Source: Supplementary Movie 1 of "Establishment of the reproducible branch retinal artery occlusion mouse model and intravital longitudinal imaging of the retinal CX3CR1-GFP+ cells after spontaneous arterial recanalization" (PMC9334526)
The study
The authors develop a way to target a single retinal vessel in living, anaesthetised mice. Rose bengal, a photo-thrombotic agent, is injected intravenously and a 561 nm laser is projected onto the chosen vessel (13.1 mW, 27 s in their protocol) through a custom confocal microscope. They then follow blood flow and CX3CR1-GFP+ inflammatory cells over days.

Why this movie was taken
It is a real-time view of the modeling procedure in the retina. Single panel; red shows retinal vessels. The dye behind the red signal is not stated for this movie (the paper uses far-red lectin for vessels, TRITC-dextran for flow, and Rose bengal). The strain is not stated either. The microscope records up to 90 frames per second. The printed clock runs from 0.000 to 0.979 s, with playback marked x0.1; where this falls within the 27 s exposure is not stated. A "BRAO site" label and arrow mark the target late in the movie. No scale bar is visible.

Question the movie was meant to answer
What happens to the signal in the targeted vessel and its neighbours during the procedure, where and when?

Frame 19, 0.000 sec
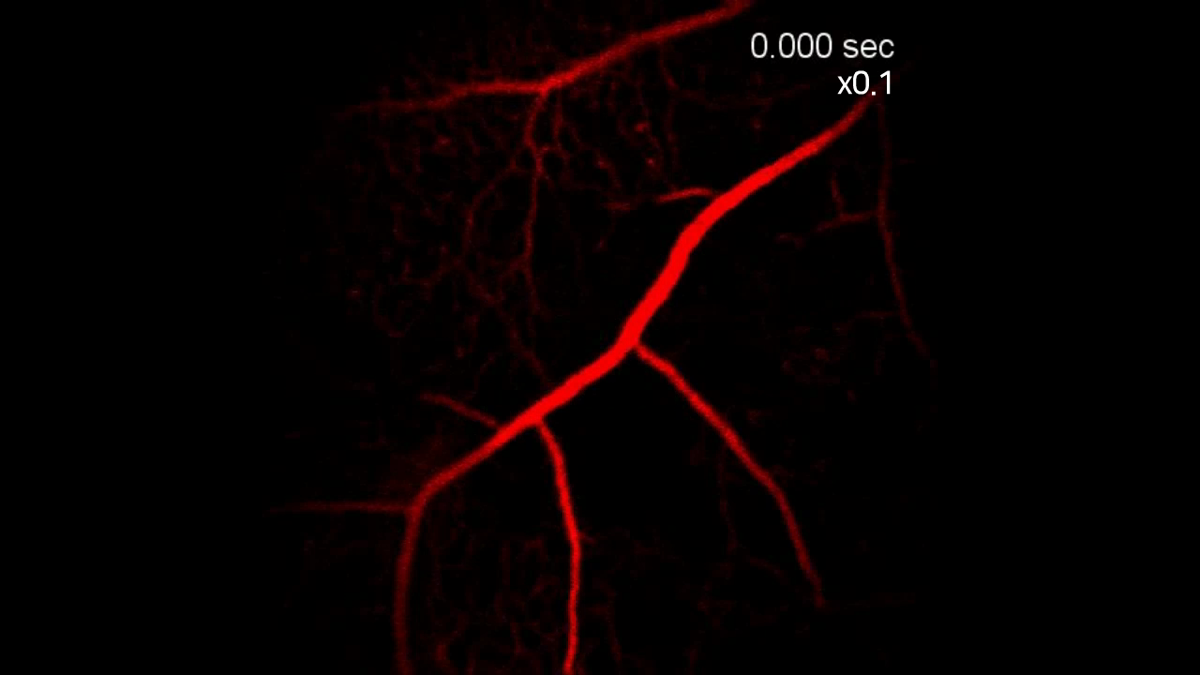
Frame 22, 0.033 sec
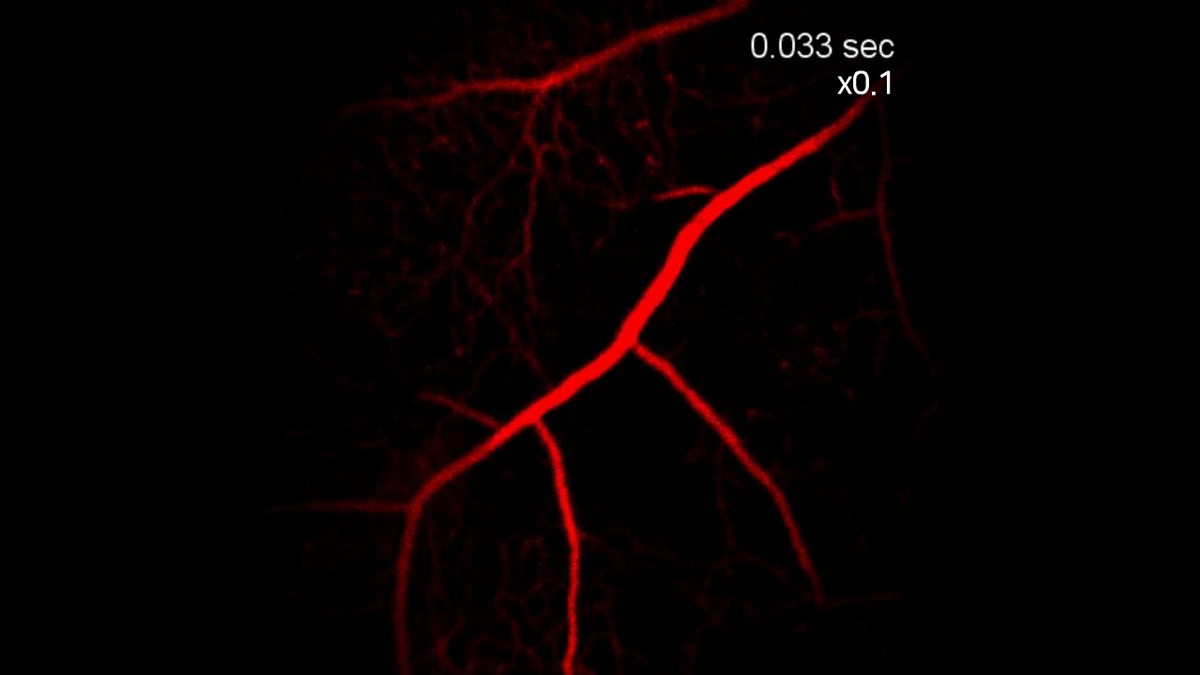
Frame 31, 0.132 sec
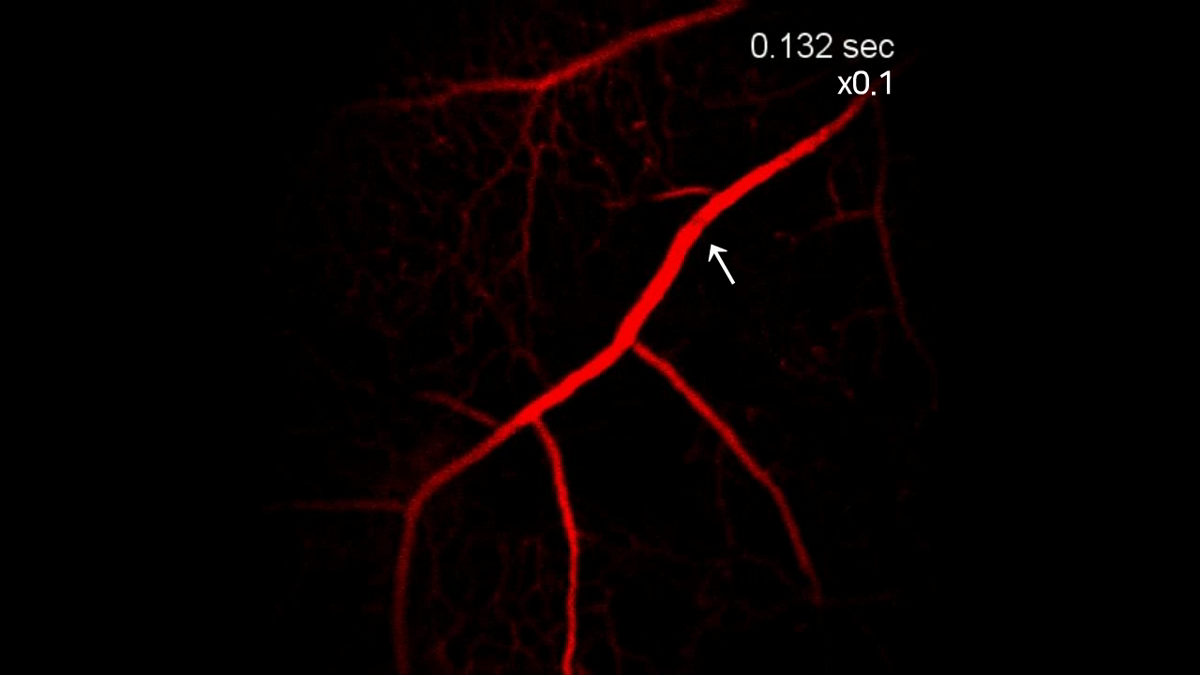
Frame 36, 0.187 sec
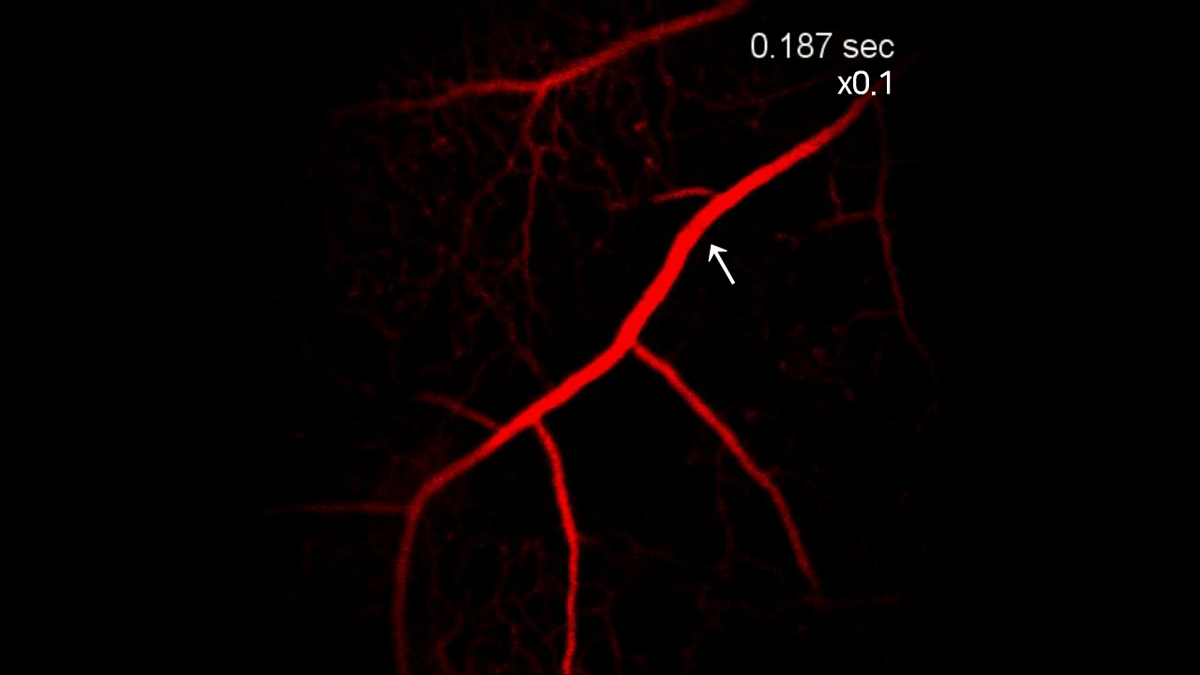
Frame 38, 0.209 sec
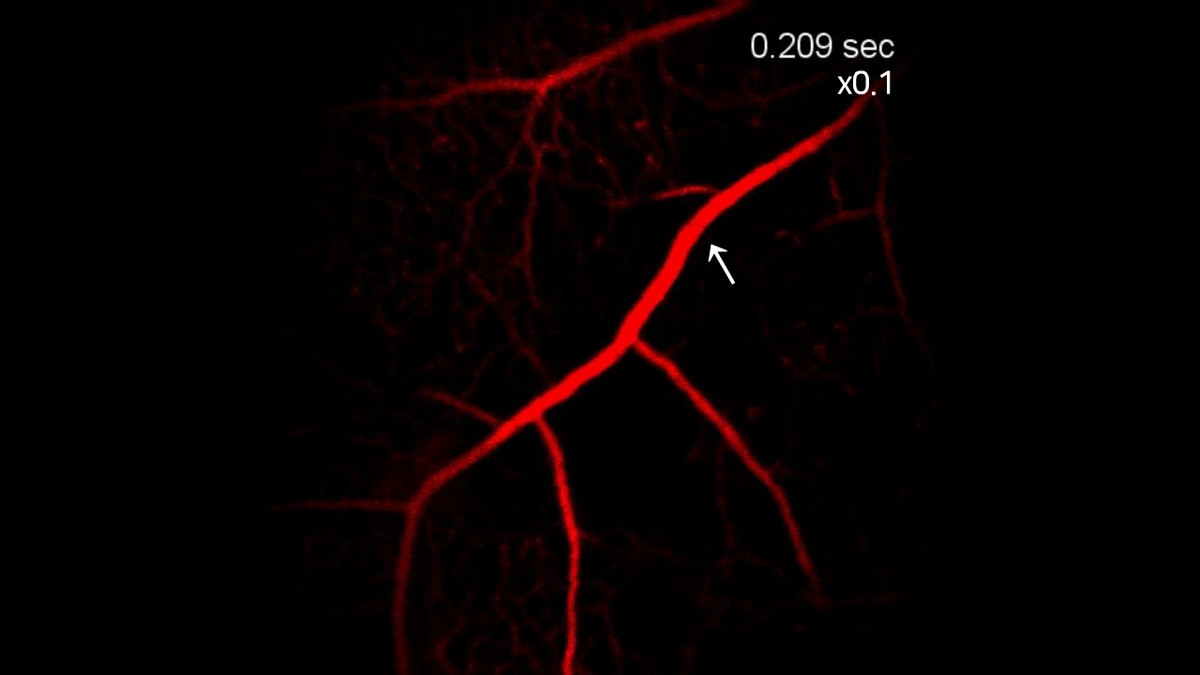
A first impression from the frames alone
The branch appears to be blocked by a travelling embolus, not a clot grown at the labelled site. Frames: a dye-poor notch sits just past the short side branch from 0.000 s and starts to shift at 0.341 s. A dye-poor body then runs along the lumen and stops at the BRAO junction by about 0.561 s. The vessel refills behind it at each step, and the junction looked normally filled until the body arrived. Established knowledge: photothrombotic clots usually take seconds or longer to build, so an occlusion appearing within a few frames fits delivery better than local growth. Inference: the procedure made or loosened an aggregate upstream that embolised, so this clip would be a real-time view of thromboembolism in a retinal artery. A steered beam that suppresses dye signal is the main rival, because beam position was not recorded here. The arrow also moves ahead of the body.

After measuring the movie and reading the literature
Travelling clot, already shown in the paper's figure
In the one event filmed, a small dark body on an upstream artery wall lets go, moves down the vessel in about 0.2 seconds and jams at the mouth of a side branch, whose dye signal then fades; the source paper already shows this in its own figure and calls the body a thrombus.

No platelet label, beam log or second event exists, so what the body is made of, and how often this happens, cannot be tested. Within that limit the first reader was right about this one event, but the paper already shows it.

Straightening the artery and plotting signal against time gives one clean track. From the first image a small dark notch sits against one wall of the trunk just past a short side branch. It holds position for 0.34 s. It then leaves, covers nearly 100 px in three frames, slows near the first bifurcation, continues at about 7 px per frame and stops at the lower side-branch mouth at 0.561 s, where it stays to the end. The notch's original place brightens (181 to 198), while a control stretch does not. The junction was normally filled until the body arrived. No comparable gap appears in two other branches. Eye motion is at most 4 px, and two repeated frames do not produce the movement.

The consequence fits an obstruction. Predicted from its neighbours, the lower side branch is on course up to frame 71, then 3.9 SD low at frame 72 and about 10 SD low by frame 78. The trunk beyond the junction brightens, with no label in the measured strip. I infer that flow in the branch largely stopped and trapped dye bleached under the scan, while the trunk stayed open. One measurement blurs this: the upstream trunk also dims towards the end, so the last frames are less specific.

A moving beam fits the source badly. The red signal is Rose bengal itself, and 561 nm light was projected through the scanner over a reduced field of view. A passing cell cluster is unlikely, because the object held to a wall and later lodged.

Figure 1E shows this sequence as timed panels, with arrows on the thrombus at each position and a final "Flow loss" in the side branch. The abstract speaks of "embolism occlusion". Other figures and supplements opened do not show the event. Photothrombi that separate and block vessels downstream are described in mouse brain (PMC11277306).

One unreported detail remains weak: detachment and the last jump, two of two steps, fall near rises in the distal signal. Later rises come faster, and the lodging itself may change that signal. I rate it a lead only. Apparent clot growth in transit cannot be separated from display clipping.

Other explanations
1) Steered beam suppressing dye, about 1%: the red signal is Rose bengal, the schematic shows polygon and galvo raster scanning, and 561 nm light covered a reduced angle of view. The spot also rests, moves unevenly and leaves one branch fading. No beam log exists to exclude it outright. 2) Clot grown in place at the label, about 2%: the junction shows no gap before arrival. Later growth on the lodged body is possible (length below 0.85 ratio 29 px at frame 73, 51 px at frame 110), but the trunk beside it also dims. 3) Passing cell cluster or plasma gap, about 4%: it sat on the wall for at least 0.34 s and then lodged. 4) Eye motion or focus, about 1%: shifts are at most 4 px against a 250 px path.

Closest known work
PMC9334526 (source, opened): same movie and event, Figure 1E. PMC11277306 (opened at passages): mouse middle cerebral artery photothrombus separates, follows the flow and occludes downstream vessels, with platelet-labelled sections; differs in organ, in a timescale of minutes and in having no frame-by-frame transit in the passages read. PMC10581236 (opened at passages): says green-light pial photothrombosis can stop downstream flow by lodging of clots. PMC10771506 (opened at passages): clots embolise under pulsatile flow loading, mouse laser injury, not retina. Left as new: only the numbers (speed, dwell, onset of the branch fade), not the event or its kind.

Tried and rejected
Eye motion: too small. Repeated frames: two, neither makes the jumps. Printed labels brightening the traces: none overlap. Side-branch fall being only pulse or general dimming: rejected, residual leaves range at frame 72. Dark gaps elsewhere: none comparable. Growth in transit: apparent, but clipping near 246 grey levels and falling brightness towards the edge prevent a claim. Pulse timing: suggestive only; period fits after lodging disagree (0.14-0.27 s) and rise intervals shorten. Arrow leads the body: at frames 48-50 the arrow has moved while the notch is still at s=201-202; annotation only. Speed in real units: no scale bar; from the 16-22 degree view I infer about 1 µm per px, so roughly 0.7 to 3 mm/s, unverified.

